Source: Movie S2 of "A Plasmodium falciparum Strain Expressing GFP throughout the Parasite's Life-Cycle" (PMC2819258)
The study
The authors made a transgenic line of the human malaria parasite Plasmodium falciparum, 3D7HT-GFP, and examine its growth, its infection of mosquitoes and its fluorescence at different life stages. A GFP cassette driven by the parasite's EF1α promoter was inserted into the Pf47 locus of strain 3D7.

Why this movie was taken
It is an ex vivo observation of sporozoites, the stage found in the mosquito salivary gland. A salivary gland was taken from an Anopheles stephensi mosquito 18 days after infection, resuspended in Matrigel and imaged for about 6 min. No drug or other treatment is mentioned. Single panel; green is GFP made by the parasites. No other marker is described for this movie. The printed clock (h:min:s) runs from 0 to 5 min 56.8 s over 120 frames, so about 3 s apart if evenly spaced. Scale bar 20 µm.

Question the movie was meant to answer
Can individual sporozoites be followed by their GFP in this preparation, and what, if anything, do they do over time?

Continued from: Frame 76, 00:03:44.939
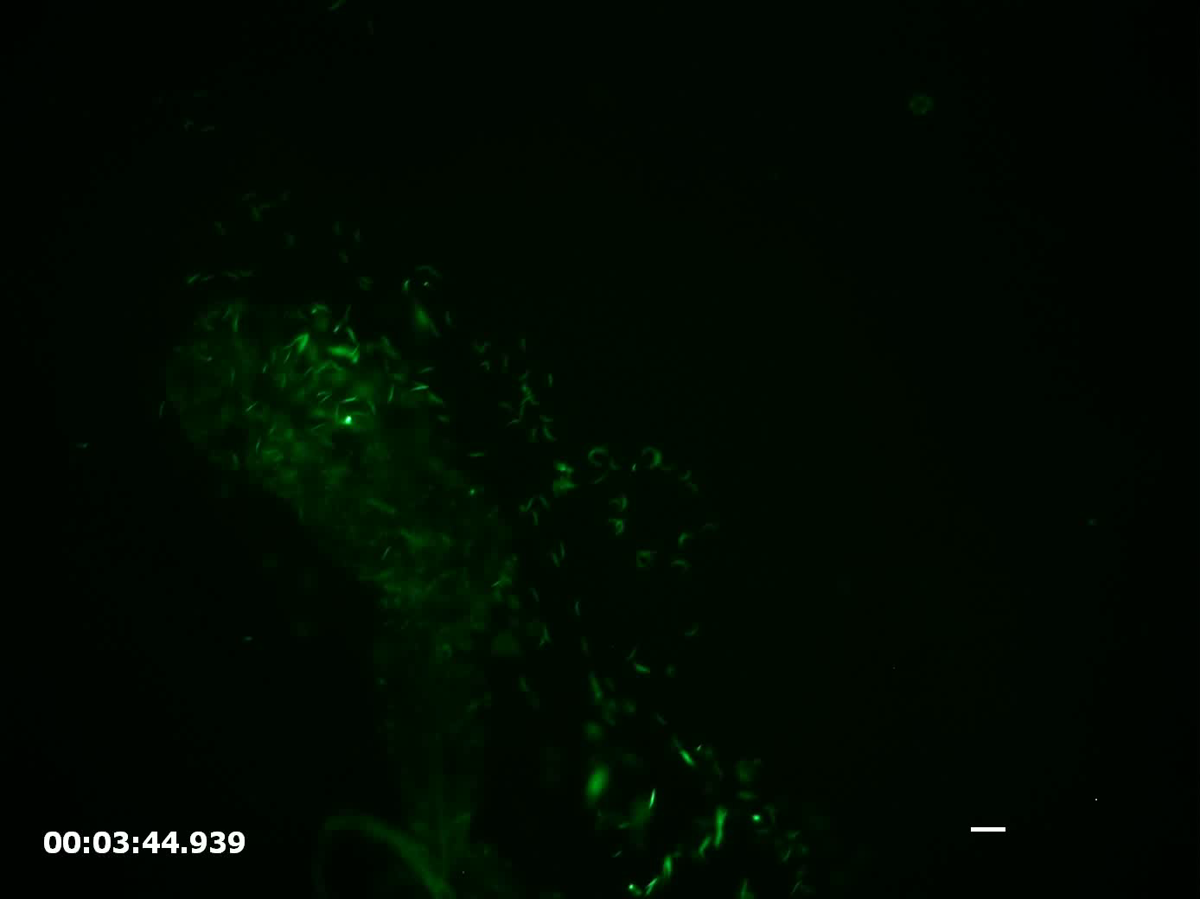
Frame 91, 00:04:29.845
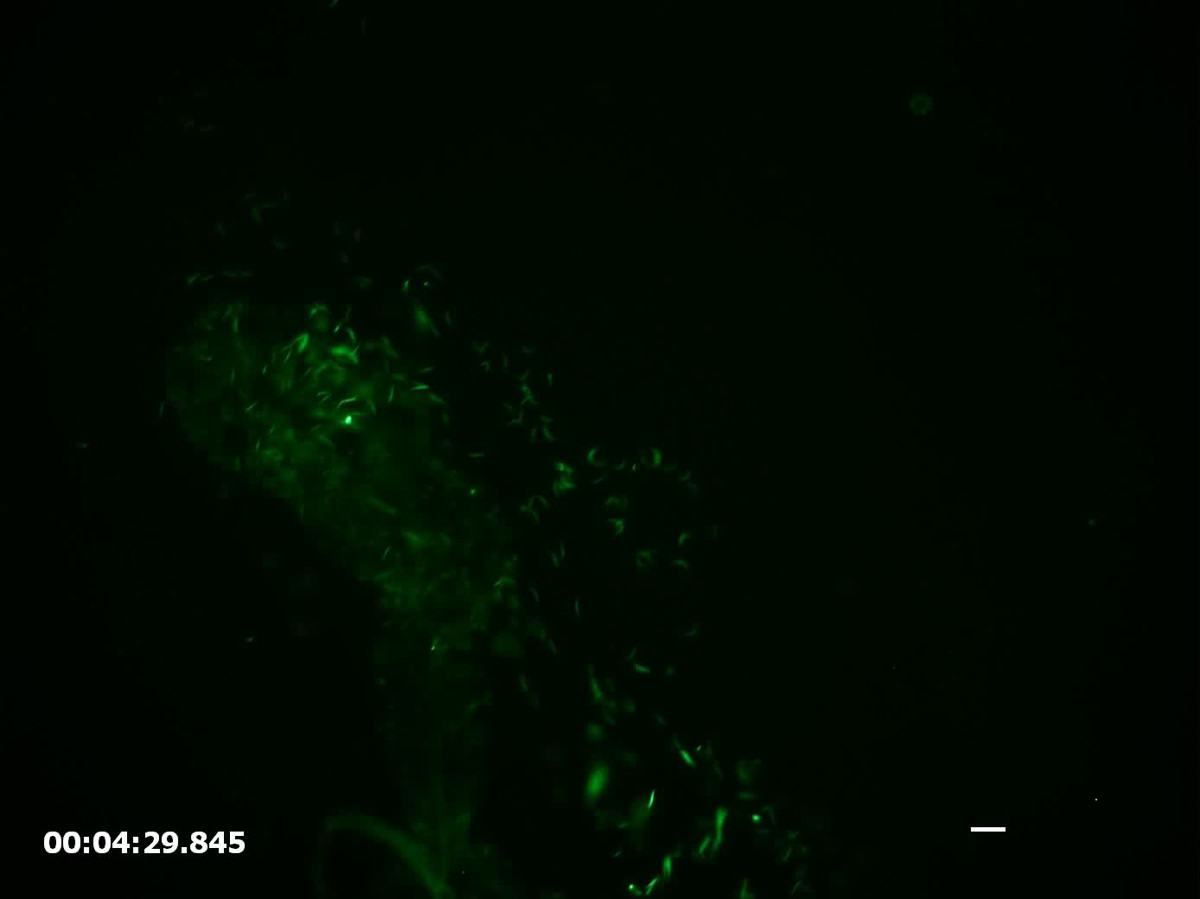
The sporozoite overlying the gland stalk completes its second loop and then stops. It lay across the top of the loop at 3:54, had swung down the side by 4:06, and since about 4:15 has shown a bright point at its leading end with a fading body behind, only about 7 µm from where this interval began. The brightening probably reflects one end dipping along the optical axis, so that its GFP stacks up or comes into focus, rather than new GFP. A curved cell gliding around a tilted or helical loop would do this.

Beside the gland, the parasite that passed its stationary neighbour slowed and has come to rest just behind the bright cell that took the same path before it. In the cluster, gliding still turns cells in place: one broad arc is now a narrower crescent, and its neighbour's opening has rotated toward the top.

Across the gland, the isolated parasite stayed a bright point from 3:54 to 4:15, then dimmed into a short streak, moving only 1–2 µm. Holding one orientation that long makes continuous free tumbling less likely, though it does not prove active turning. Most lobe parasites remain still.

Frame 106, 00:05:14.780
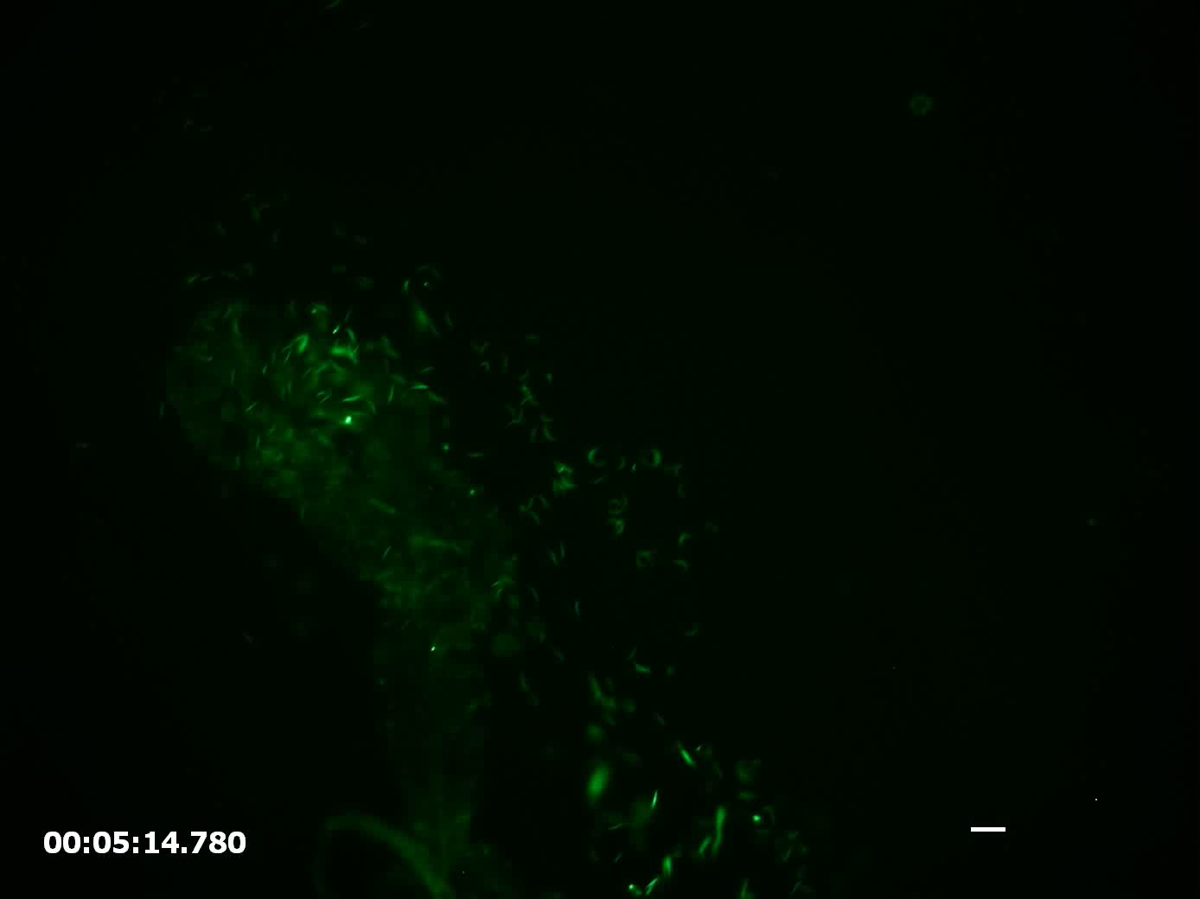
Gliding sporozoites are still changing position on their loops after five minutes, but the parasite overlying the gland stalk has stalled in one orientation. It has stayed a bright, compact mark since about 4:15, shrinking almost to a point with little travel. Its bouts of turning are therefore separated by pauses. A lasting end-on pose suggests attachment at one pole, like the one-ended attachment seen on glass (PMC12884444) but without the waving, or the gel holding the cell; GFP cannot show which.

At the gland margin, another bright point appeared by 4:44 and persisted, probably a parasite tipping upright or entering focus. Across the gland, the isolated parasite did the reverse, dimming into a flatter streak with little net travel.

In the cluster, parasites at the gland-distant edge left their parking place, spread briefly into a ring at about 4:50 and bunched into the same crescent again by about 5:05. Another arc has filled toward a ring, and outer-edge cells have shifted, while several neighbours kept their shapes. Near the lobe's bright centre, a few crescents also changed orientation or focus, so not every parasite over the lobe is inactive, though most held position.

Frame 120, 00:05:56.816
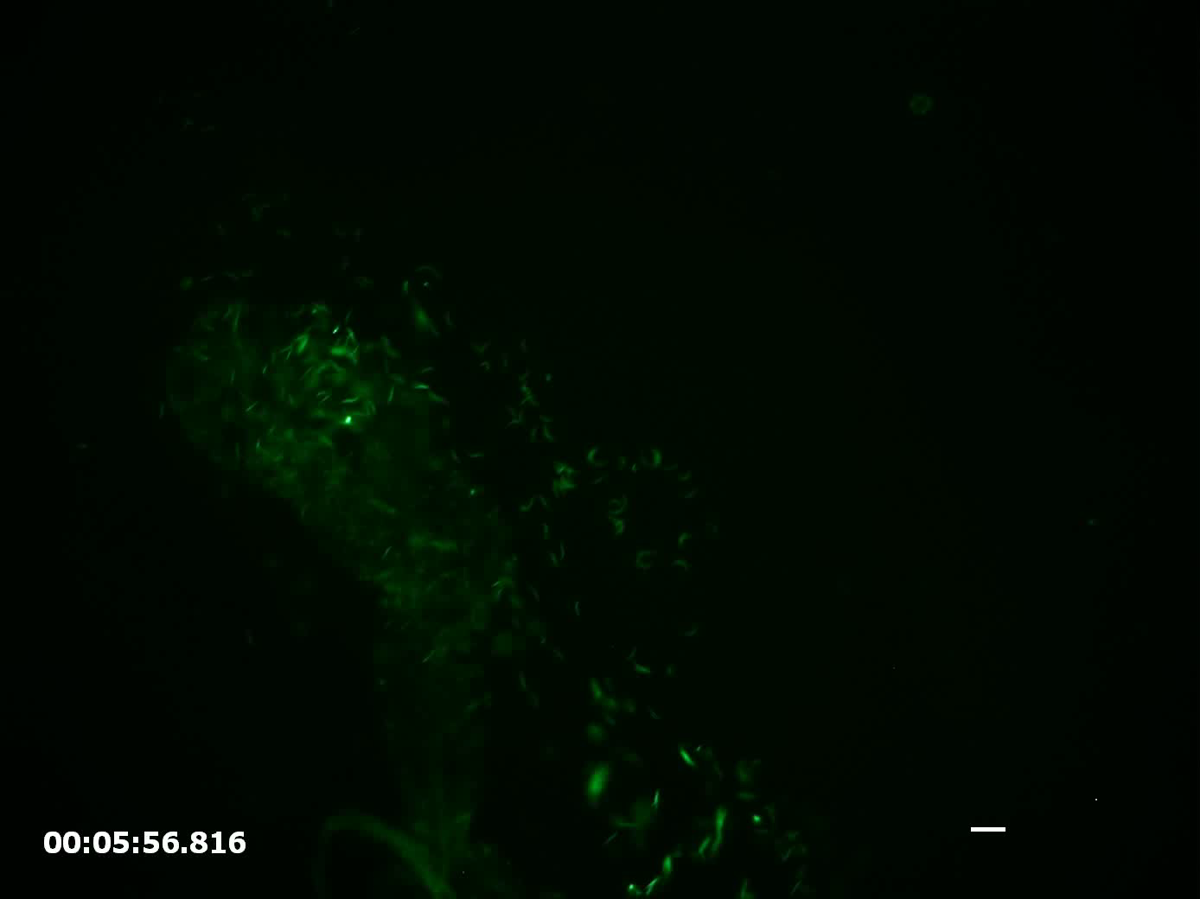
The sporozoite overlying the gland stalk was paused, not dead or permanently stuck: it stayed a bright point until about 5:42, then drew out lengthwise and lay as a dim, flat streak by 5:51, with its far end several micrometres beyond the old site. After nearly 90 s in one pose it emerged along its own long axis within about 9 s, which looks more like resumed gliding than toppling. Probably an adhesion let go or its motor re-engaged; passive release by the gel is also possible. Its dimming reflects orientation or focus, since GFP would not be lost that fast.

In the cluster, gliding cells again changed on their own spots: the loop at the gland-distant edge opened into a faint ring and closed back to a crescent, a fuller ring thinned, and outer-edge parasites shifted along the rim. At the gland margin, one bright point drew out into a short streak as its neighbour persisted.

Most lobe parasites held position to the end, and so did most released ones. Individual sporozoites are therefore traceable by GFP for six minutes: a minority glide, in laps on fixed loops or in runs of tens of micrometres, with rests between.

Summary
*P. falciparum* sporozoites wait in the mosquito salivary gland until saliva carries them into skin. From other work, an actin-myosin motor beneath the plasma membrane pulls adhesins rearward, so the curved cell glides without changing shape. Here EF1α-driven GFP marks parasites both crowded in the gland lobe and released into the Matrigel.

By 0:12, a lone parasite beyond the lobe tip had run most of a 7 µm loop at about 1.5 µm/s while neighbours held still. Single cells lapped their loops in roughly 15–18 s during bouts, some clockwise and some counterclockwise, then parked for up to minutes. Other parasites travelled: one ran about 40 µm between 2:15 and 2:39, and another covered about 80 µm from 2:39 to 3:51, resting at a pair of cells on the way. The parasite overlying the gland stalk glided around two loops of opposite sense from 2:36, paused as a bright point from about 4:15 to 5:42, then slid out flat by 5:51. Most parasites, in the lobe and outside it, held position. GFP in the cluster fell steadily by about half, in parked cells too, as bleaching would produce.

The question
Yes, where parasites are sparse. Individual sporozoites can be followed by GFP, and a minority glide, in stop-and-go laps on fixed loops or in longer runs; the rest stay still. Local laps beside stationary neighbours, at the speed reported for *P. falciparum* in human skin (1.1 µm/s on average, PMC6748968) and on glass (1–2 µm/s, PMC12884444), strongly support active gliding. Tracking is poor within the crowded lobe and weakens as cells dim. Without depth information, movement along the optical axis is missed, so speeds are minimum values. There is no motility inhibitor, so slow creep and tipping of some cells could be passive.

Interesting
1. Loops in the cluster switch between ring and crescent with little change in total GFP, and carry two or more times the GFP of single-cell loops. Several parasites probably share a track, bunching when parked and spreading when they glide. Confidence is moderate, since brightness per cell varies. Faster imaging of mixed GFP and red-fluorescent sporozoites, at low light, would count cells per loop.

2. Parasites alternate bouts and pauses on the same spot, and the stalk parasite held one pose for nearly 90 s before sliding out. Adhesions that hold and then release could explain this. I am confident of the stop-and-go, unsure of its cause. Cytochalasin D, with reflection interference imaging of sporozoites on glass, would test the motor and adhesion.

3. Several parasites beside the gland took the same line one after another, past stationary cells. The gel may have a seam or the gland edge may guide them, or earlier cells may leave an adhesive trail. Confidence is high for the shared path, low for the reason. Tracking parasites in 3D with stained matrix and shed surface protein would separate these.

